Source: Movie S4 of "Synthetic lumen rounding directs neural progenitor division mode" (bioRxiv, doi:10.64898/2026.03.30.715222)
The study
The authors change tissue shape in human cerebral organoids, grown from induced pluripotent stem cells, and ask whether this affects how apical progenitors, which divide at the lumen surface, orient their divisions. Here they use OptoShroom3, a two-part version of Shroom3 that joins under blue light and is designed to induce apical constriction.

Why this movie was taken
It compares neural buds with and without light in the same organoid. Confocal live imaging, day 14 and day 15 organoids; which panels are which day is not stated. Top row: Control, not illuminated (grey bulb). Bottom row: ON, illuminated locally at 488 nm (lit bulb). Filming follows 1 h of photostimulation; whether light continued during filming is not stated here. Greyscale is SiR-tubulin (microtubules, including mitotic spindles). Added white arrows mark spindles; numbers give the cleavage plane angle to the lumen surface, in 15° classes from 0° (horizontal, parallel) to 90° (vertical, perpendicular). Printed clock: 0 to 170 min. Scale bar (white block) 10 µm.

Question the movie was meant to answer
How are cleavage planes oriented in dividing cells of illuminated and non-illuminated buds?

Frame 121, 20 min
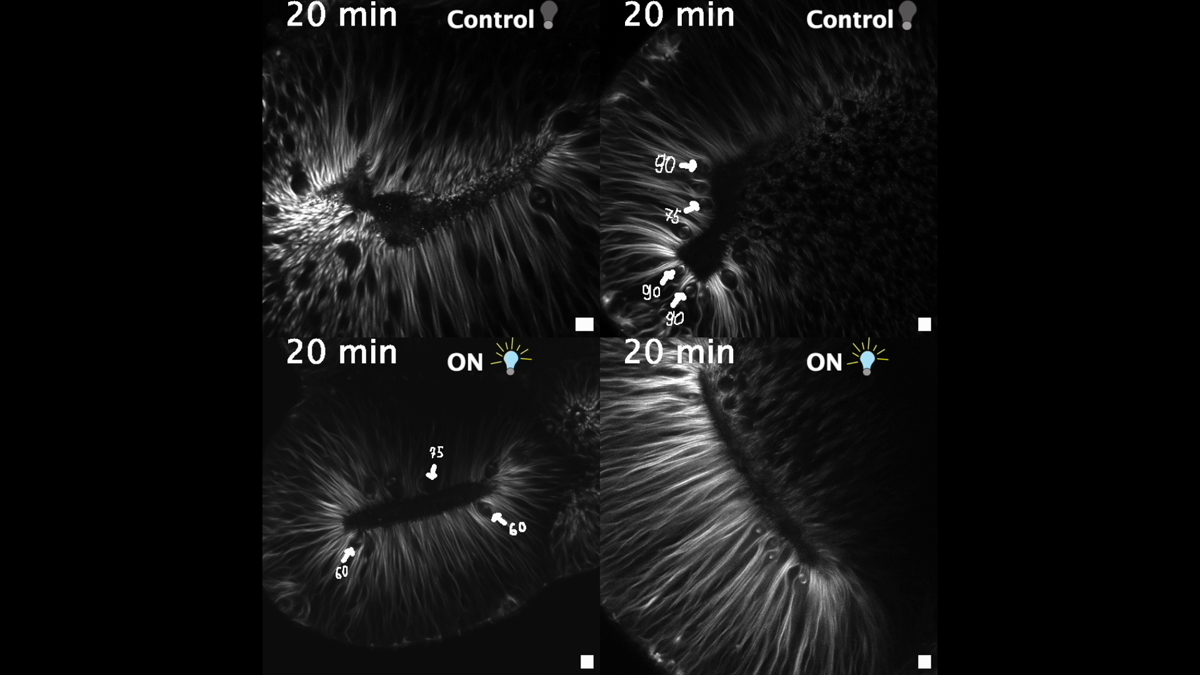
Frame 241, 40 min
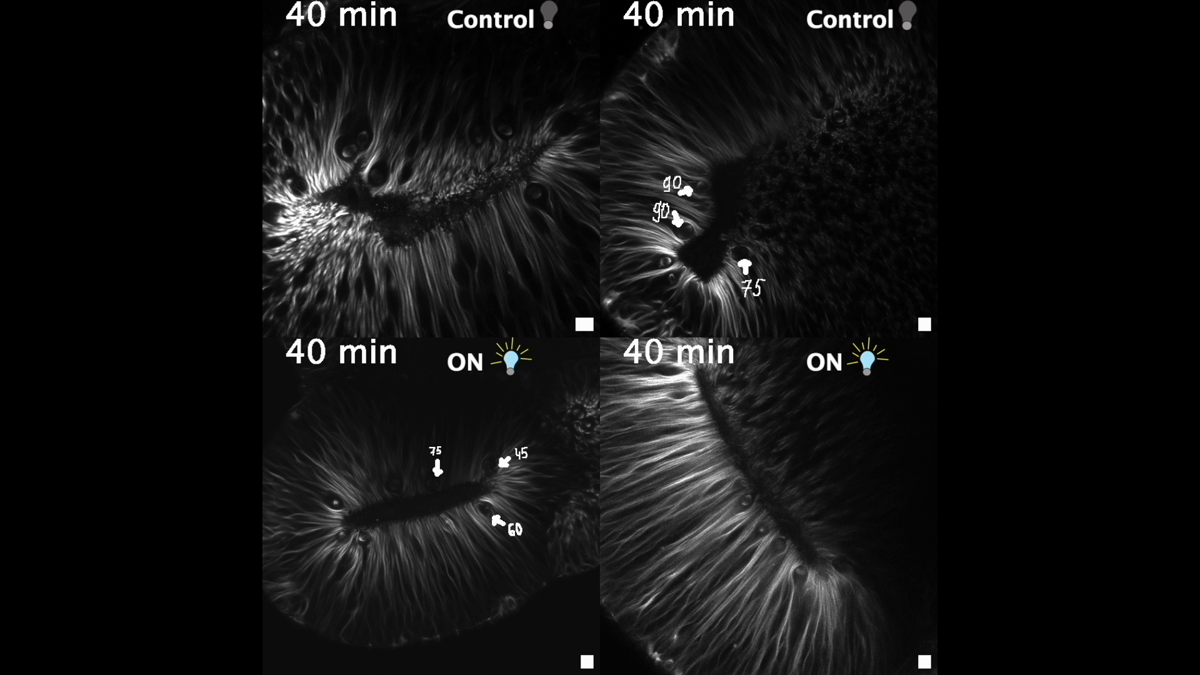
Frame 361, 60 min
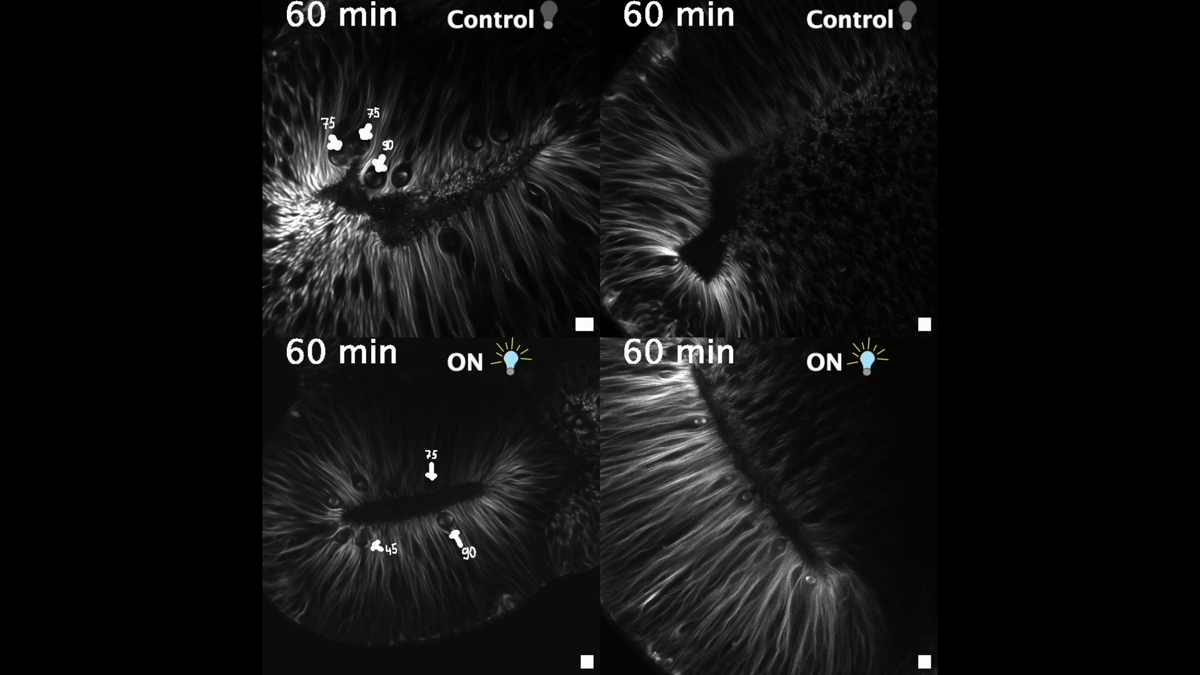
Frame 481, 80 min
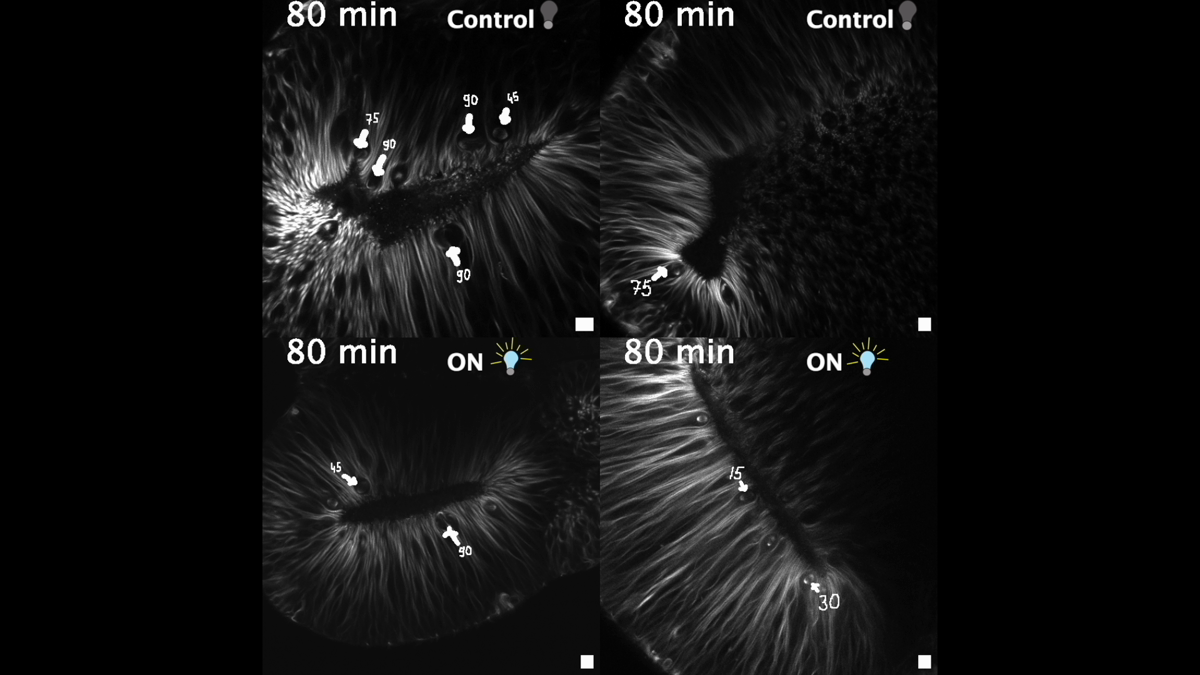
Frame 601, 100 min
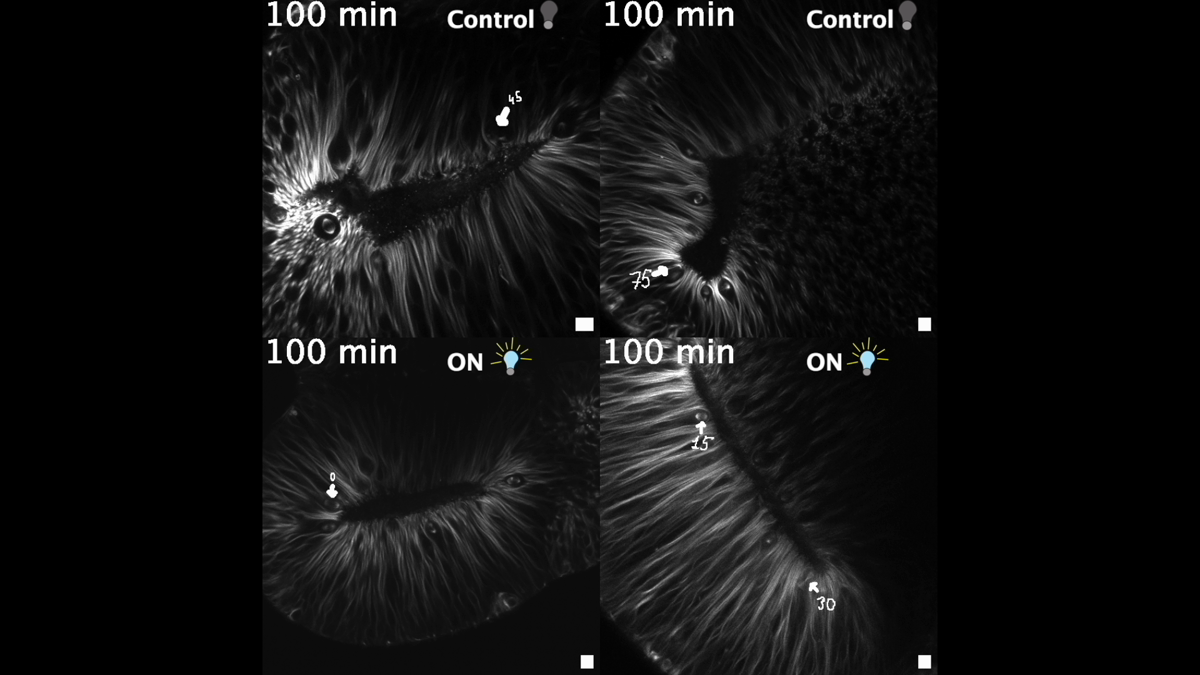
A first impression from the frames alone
Apical progenitors enter mitosis in adjacent pairs, possibly sisters dividing in step. Seen: by 50 min six rounded, tubulin-poor cells with foci stand on one flank as three touching or near-touching pairs, with intact interphase bundles between pairs. The partners round within about 10 min of each other. Two neighbouring cells with tubulin spots also appear together in an illuminated bud. Established: vertical divisions leave sisters side by side, and sisters can inherit similar cycle lengths. Inference: the pairs may be sisters from an earlier vertical division, or neighbours triggering each other's entry. Partners are not always scored alike (one pair is 90° and 45°). Paired cells would not be independent counts in the light comparison.

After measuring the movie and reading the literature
Paired divisions not shown to exceed chance
Neighbouring cells in a human brain organoid sometimes start dividing side by side within ten minutes, but among 113 dividing cells in eight filmed tissue buds this happened about as often as chance predicts, so these films do not show that sister cells divide in step.

What cannot be tested comes first: these films have no lineage label, one optical plane and about 3 h, so sisterhood was never observable. What can be tested is whether neighbours enter mitosis together more often than crowding gives.

The snapshot is real. On one flank of the first control bud, six of six cells round up between about 30 and 50 min, form spindles and go on towards division; none was round at 20 min. Within each proposed pair the partners round about 10 min apart. No abrupt change of plane is seen.

The grouping into three pairs is less secure. Gaps along the row, measured in one frame, are 12, 22, 18, 46 and 18 µm. Only the two corner cells share a tubulin-free space; a bright interphase bundle divides the next two. Whether spacing is pair-like depends on the null chosen (p = 0.19 to 0.03). Partners leave mitosis 10-30 min apart.

I listed 113 mitotic entries in eight buds, four here and four in Movie S2, and shuffled entry times within each bud. Close co-entries (20 µm, 10 min) numbered 15 against 13.1 by chance (p = 0.31); the first version of the catalogue gave 14 against 13.0 (p = 0.42). The test can see synchrony: it found planted pairs in 72% of simulations when 20% of events were paired and in 93% at 30%, but in only 25% at 10%. Widespread sister synchrony is unlikely; a small minority is not excluded.

One result leans the other way. The flagged bud alone has 8 against 4.6 co-entries at 25 µm (p = 0.06) and 11 against 6.6 at 35 µm (p = 0.04), uncorrected and chosen because it looked clustered. At 15 µm, touching distance, it has 2 against 2.0. If anything, that suggests a loose regional burst rather than sister pairs.

One S2 control pair enters, aligns and divides together at the same scored angle. The paper prints it in Fig. 3A as an example of vertical cleavage, with no remark on timing; Figs S4 and S5 show angles only.

In mouse telencephalon, apical mitoses over about 3 h are randomly placed (PMC11659106). Sisters with correlated cycles are known from zebrafish retina (PMC3485567), so a true case would be of a known kind.

I conclude that the cells are as described, and that synchronous sister pairs are not supported. Concern that pairs bias the light comparison is not shown either way; cells sharing a bud may be non-independent for other reasons (inference).

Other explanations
1. Sisters dividing in step explain most of the flagged pairs (about 12%). For: A1/A2 and the S2 75°/75° pair look the part; correlated sister cycles are tracked in zebrafish retina (PMC3485567). Against: no excess in 113 entries; exits 10-30 min apart in the flagged pairs; no lineage evidence.

2. Local burst or neighbour-triggered entry on one flank (about 12%). For: six of the ten upper-flank entries fall within about 20 min; the flagged bud's excess is larger at 25-35 µm (p = 0.06, 0.04) than at touching distance (15 µm: 2 against 2.0, p = 0.64), which favours a regional burst over sister pairs. Against: the flank-burst test itself gave p = 0.12; no excess when all eight buds are pooled.

3. Slow or abrupt change of image plane bringing cells into view together (about 6%). Against: steady correlation over 20-60 min, and the cells are followed from elongated to round to divided. It remains possible for later bursts, since the correlation dips to 0.57 at 150-160 min in control bud 1.

4. One division counted as two: excluded for A1/A2, since both have spindles at 40-50 min.

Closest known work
Nearest, passages read: PMC11659106. In toto live imaging of mouse telencephalic neuroepithelium; cumulative apical mitoses over about 3 h are 'random', neither clustered nor regular. Same: tissue kind, time span, and the answer for the pooled buds here. Differs: mouse E11-13, 3D en-face view, Ripley's K rather than a space-time permutation. Left as new: only a small, unblinded check in human organoids.

PMC3485567, passages read: zebrafish retina clones; sister progenitors have highly correlated cell cycle times. Same: the proposed mechanism, with true lineages. Differs: fish retina.

PMC10570144, abstract opening only: synchronises apical constriction with mitosis within a cell, not between neighbours.

Cai, Hayes and Nowakowski (1997), clonal synchrony in mouse ventricular zone: recalled from memory; two searches did not find it, so a lead only.

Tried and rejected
Abrupt plane jump for the flagged six. A1/A2 as daughters of one division. Pooled neighbour clustering at 15-50 µm and 10-20 min. Flank burst (p = 0.12). Pair-like spacing (p = 0.19, 0.10, 0.03 under three nulls; not robust). Illuminated-bud comparison pair (about 25 µm apart, staggered). Not rejected: weak clumping in the flagged bud alone (p = 0.04-0.15 at 20-35 µm). Own error corrected: the first 6 µm A1-A2 gap used positions from different frames. Limits: one unblinded hand catalogue, single optical plane, annotations hide cells, 10 min sampling, three S4 panels scaled at 11 px per 10 µm.

